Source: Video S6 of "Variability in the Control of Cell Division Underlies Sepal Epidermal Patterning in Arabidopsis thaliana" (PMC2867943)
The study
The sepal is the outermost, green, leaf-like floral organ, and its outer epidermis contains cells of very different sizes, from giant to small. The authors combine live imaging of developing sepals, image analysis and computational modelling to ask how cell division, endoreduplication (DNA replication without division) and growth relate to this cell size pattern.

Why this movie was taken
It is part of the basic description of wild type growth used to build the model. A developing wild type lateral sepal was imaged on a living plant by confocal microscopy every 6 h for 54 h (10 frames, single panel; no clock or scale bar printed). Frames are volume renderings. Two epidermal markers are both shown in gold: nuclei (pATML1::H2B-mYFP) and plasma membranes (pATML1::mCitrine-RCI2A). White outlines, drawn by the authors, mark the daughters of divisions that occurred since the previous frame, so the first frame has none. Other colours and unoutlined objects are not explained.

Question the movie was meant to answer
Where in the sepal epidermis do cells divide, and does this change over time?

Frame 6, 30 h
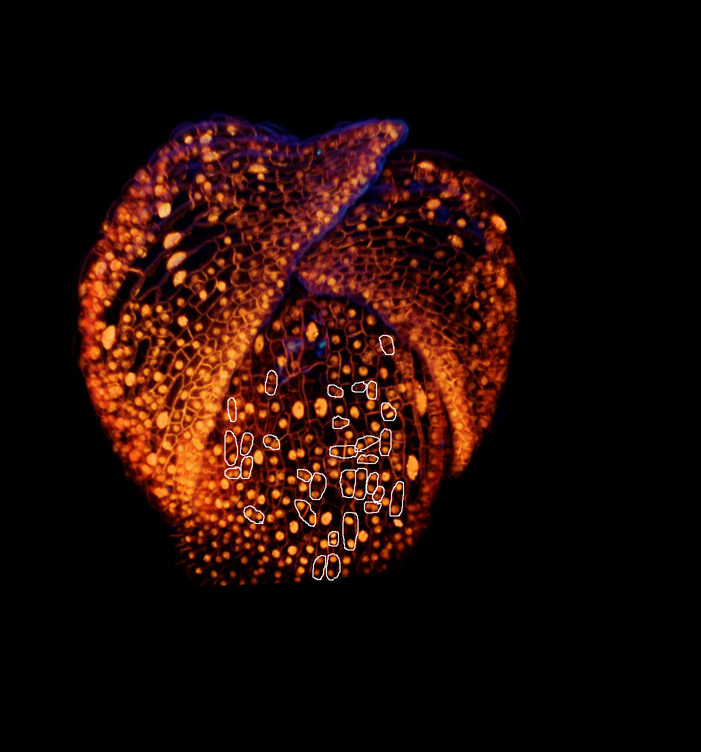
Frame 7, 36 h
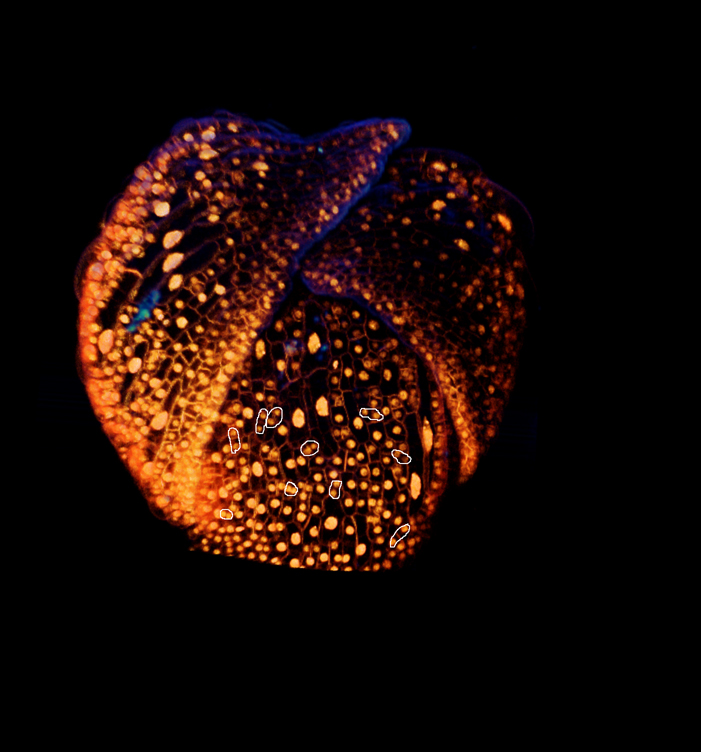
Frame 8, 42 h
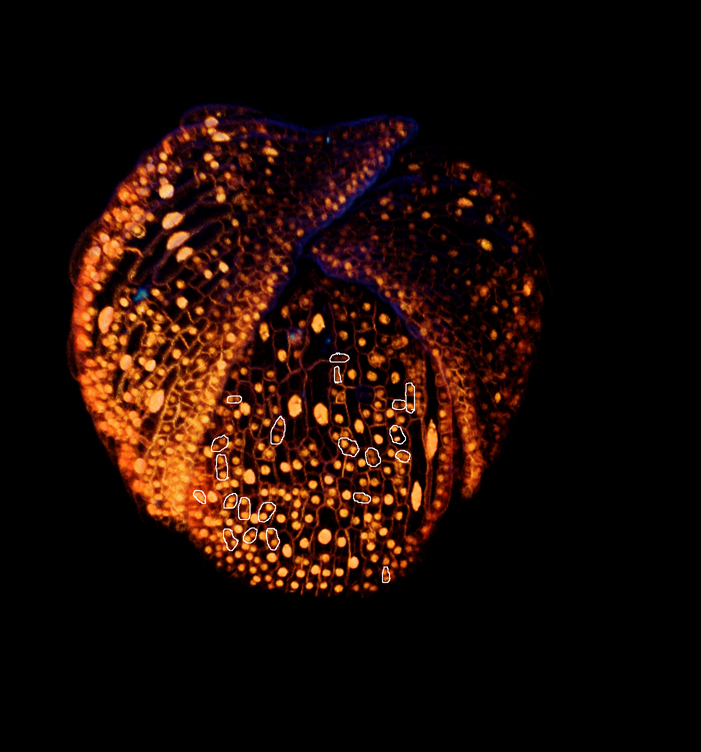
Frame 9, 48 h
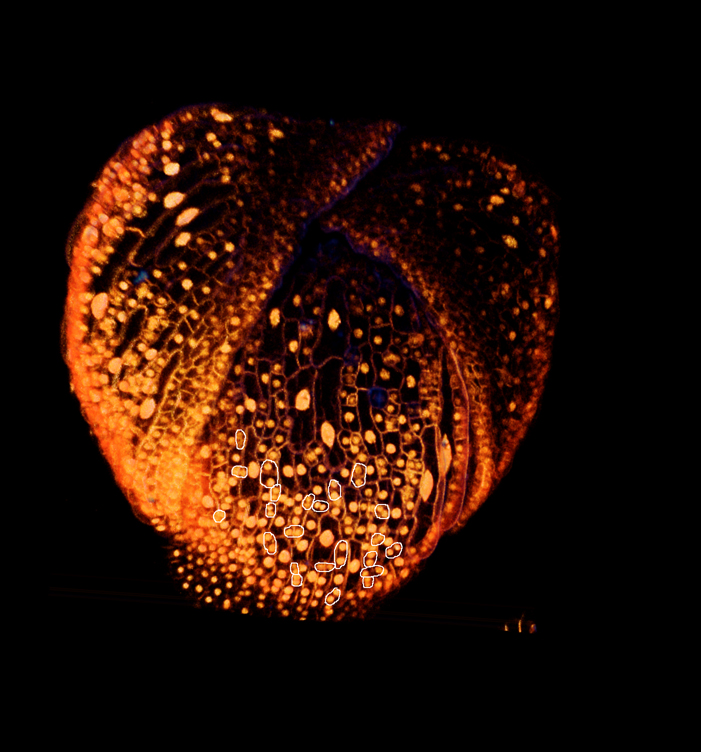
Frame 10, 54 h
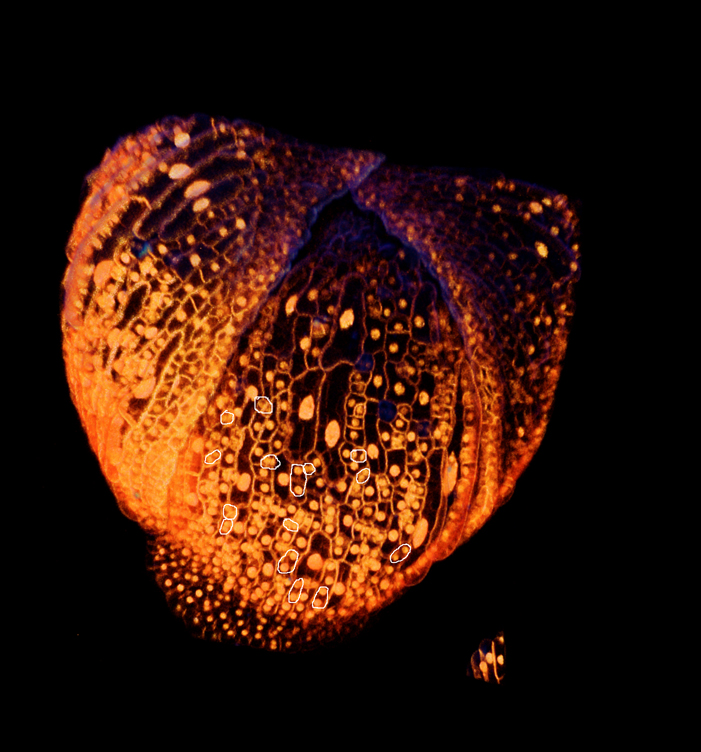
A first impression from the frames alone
Delayed second divisions of compact cells resemble formation of guard-cell pairs. Seen: several compact cells born at 30 or 36 h stay single and then divide by 54 h, one into a rounded pair with a wall across it. Established: guard cells form by one symmetric division of a guard mother cell. Inference: the last divisions near the upper boundary may belong to the stomatal lineage. If so, division scores mix two programmes, and the end of pavement-cell division may lie further toward the base than the outlines suggest.

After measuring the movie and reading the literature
Some outlined sepal divisions make breathing-pore cells
In this growing Arabidopsis sepal, three of the four guard-cell pairs labelled by the authors trace back to divisions outlined in the movie, so its record of where cells divide includes guard-cell divisions, but whether the two delayed divisions seen in the last frame are of that kind could not be tested.

What cannot be settled comes first. The movie ends at 54 h, when the two delayed divisions of interest appear, so their fate is untested. My attempt to move the division boundary by removing guard-cell-like divisions also failed.

What is seen is solid. Using large nuclei as landmarks, I followed one daughter of a 36 h division that stayed single until 54 h and then became a rounded pair with an oblique wall. A daughter of a 30 h division did the same after 24 h. Both sisters stayed single. A third small cell born at 30 h never divided, so delayed division is not a rule.

The movie has its own positive control. Fig 3C is its 54 h frame and marks four guard-cell pairs. Three of four trace to divisions the authors outlined, one at 30 h and two at 42 h, including the highest outline at 42 h. It is therefore shown that the scored divisions include guard-cell divisions. At 42 h that is 2 of 21 outlines; none is shown at 54 h. By hand measurement these pairs dim to 0.1-0.4 of local nuclei, and the compared cells do not. An optical-flow repeat was less clean: one known pair was dim from the start, one was mistracked, and some 30 h outlines not marked as guard cells were also dim.

That the two 54 h pairs are guard cells is an inference, from compact shape, a wall across, and a delay like the meristemoid-to-guard-cell intervals of Fig S1. Against it, their outlines are 168 and 113 px2, and the three known guard-cell divisions were 79-82. I put it at 70% and 60%.

Does the boundary move? It depends on the rule. Roundness lowers the 54 h top from 0.52 to 0.39, but roundness finds only one of the three known guard-cell divisions. Small area leaves the 54 h top unchanged and lowers the 42 h top from 0.63 to 0.53. The claim that pavement division ends nearer the base is untested.

Guard cells are labelled by the authors in all three other movies I opened; I measured fading in one pair of the KRP1 movie, from 0.84 to 0.24.

The paper already says that stomatal divisions follow patterning divisions, that stomatal differentiation moves down with the end of division, and that cells with four or five rounds are generally stomatal. It does not split Fig 3D. Leaves are known to have a first arrest front that spares meristemoids. What is left is a small, expected re-analysis, so interest is low.

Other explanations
1. A and B are last ordinary pavement divisions. For: larger outlines than the three known guard-cell divisions, nuclei as bright as neighbours, and Fig S1 marks ordinary divisions (*) as late as 54 h. Against: shape, delay, single sister. About 20% for A, 28% for B.
2. Amplifying meristemoid divisions. For: Fig S1 shows repeated M divisions. Against: pair A looks equal, not unequal (by eye). About 10% for each.
3. Tracking or rendering artefact. Against: cells keep place beside giant cells frame by frame, walls are visible, and the authors outlined the same divisions. Optical flow reproduces lineage A within 4 px and B within 6.7 px. Below 3%.
4. The upper boundary is set by general slowing of the cell cycle rather than by stomatal fate. Compatible with guard-cell divisions being included; not tested. At 42 h, 19 of 21 outlines are not marked gc by 54 h, so most scored divisions have no shown stomatal fate.

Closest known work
PMC2867943 (source, opened) is nearest: gc labels in the same frame and M-then-g timing in a sister movie. Left as new: only the tracing of 3 labelled pairs to their outlines, and the unperformed split of Fig 3D.
PMC12325319 (opened, passages): in leaves the first arrest front does not stop meristemoid divisions; a second front does. Same two-programme idea; leaf, review.
PMC10680605 (opened, passages): sepal divisions follow a basipetal gradient; no stomatal split in the passages read.
PMC10016323 (opened, passages): cell cycle of the single symmetric guard-cell division, in cotyledons.
PMC9931181 (opened, passages): sepal review; guard cells are the smallest cells and contain chloroplasts.
PMC12599956 (opened, passages): giant-cell pattern; does not test this.
PMC10881030 (search listing only): size threshold for stomatal commitment.

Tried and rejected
Roundness as a guard-cell marker: rejected, because aspect ratio below 1.5 finds 1 of the 3 known guard-cell divisions. The boundary shift from 0.52 to 0.39 at 54 h rests on it and is withdrawn as evidence. Outline area: the three known cases are 79-82 px2, which fits neither A nor B; the areas are of hand-drawn outlines.
Height against aspect ratio: rho -0.58, p=0.02 at 54 h; rho 0.03, p=0.89 at 42 h. Height against area: p=0.11 and 0.64. Halves compared: p=0.22 and 0.36. One significant result of six, uncorrected.
Fading test: separates the three known pairs from others, but cannot decide newborn pairs; in the optical-flow version GCb does not fall and GCc is mistracked. In 16 outlines at 30 h some not marked gc are also low, for example (388,345) ending at 0.30 near the edge and (317,486) starting at 0.29, so low signal alone is not specific.
My heights are vertical positions from an approximate tip and base (42 h top 0.63 against about 0.72 in Fig 3D). The first outline extraction was incomplete. The fourth gc pair was not traced.

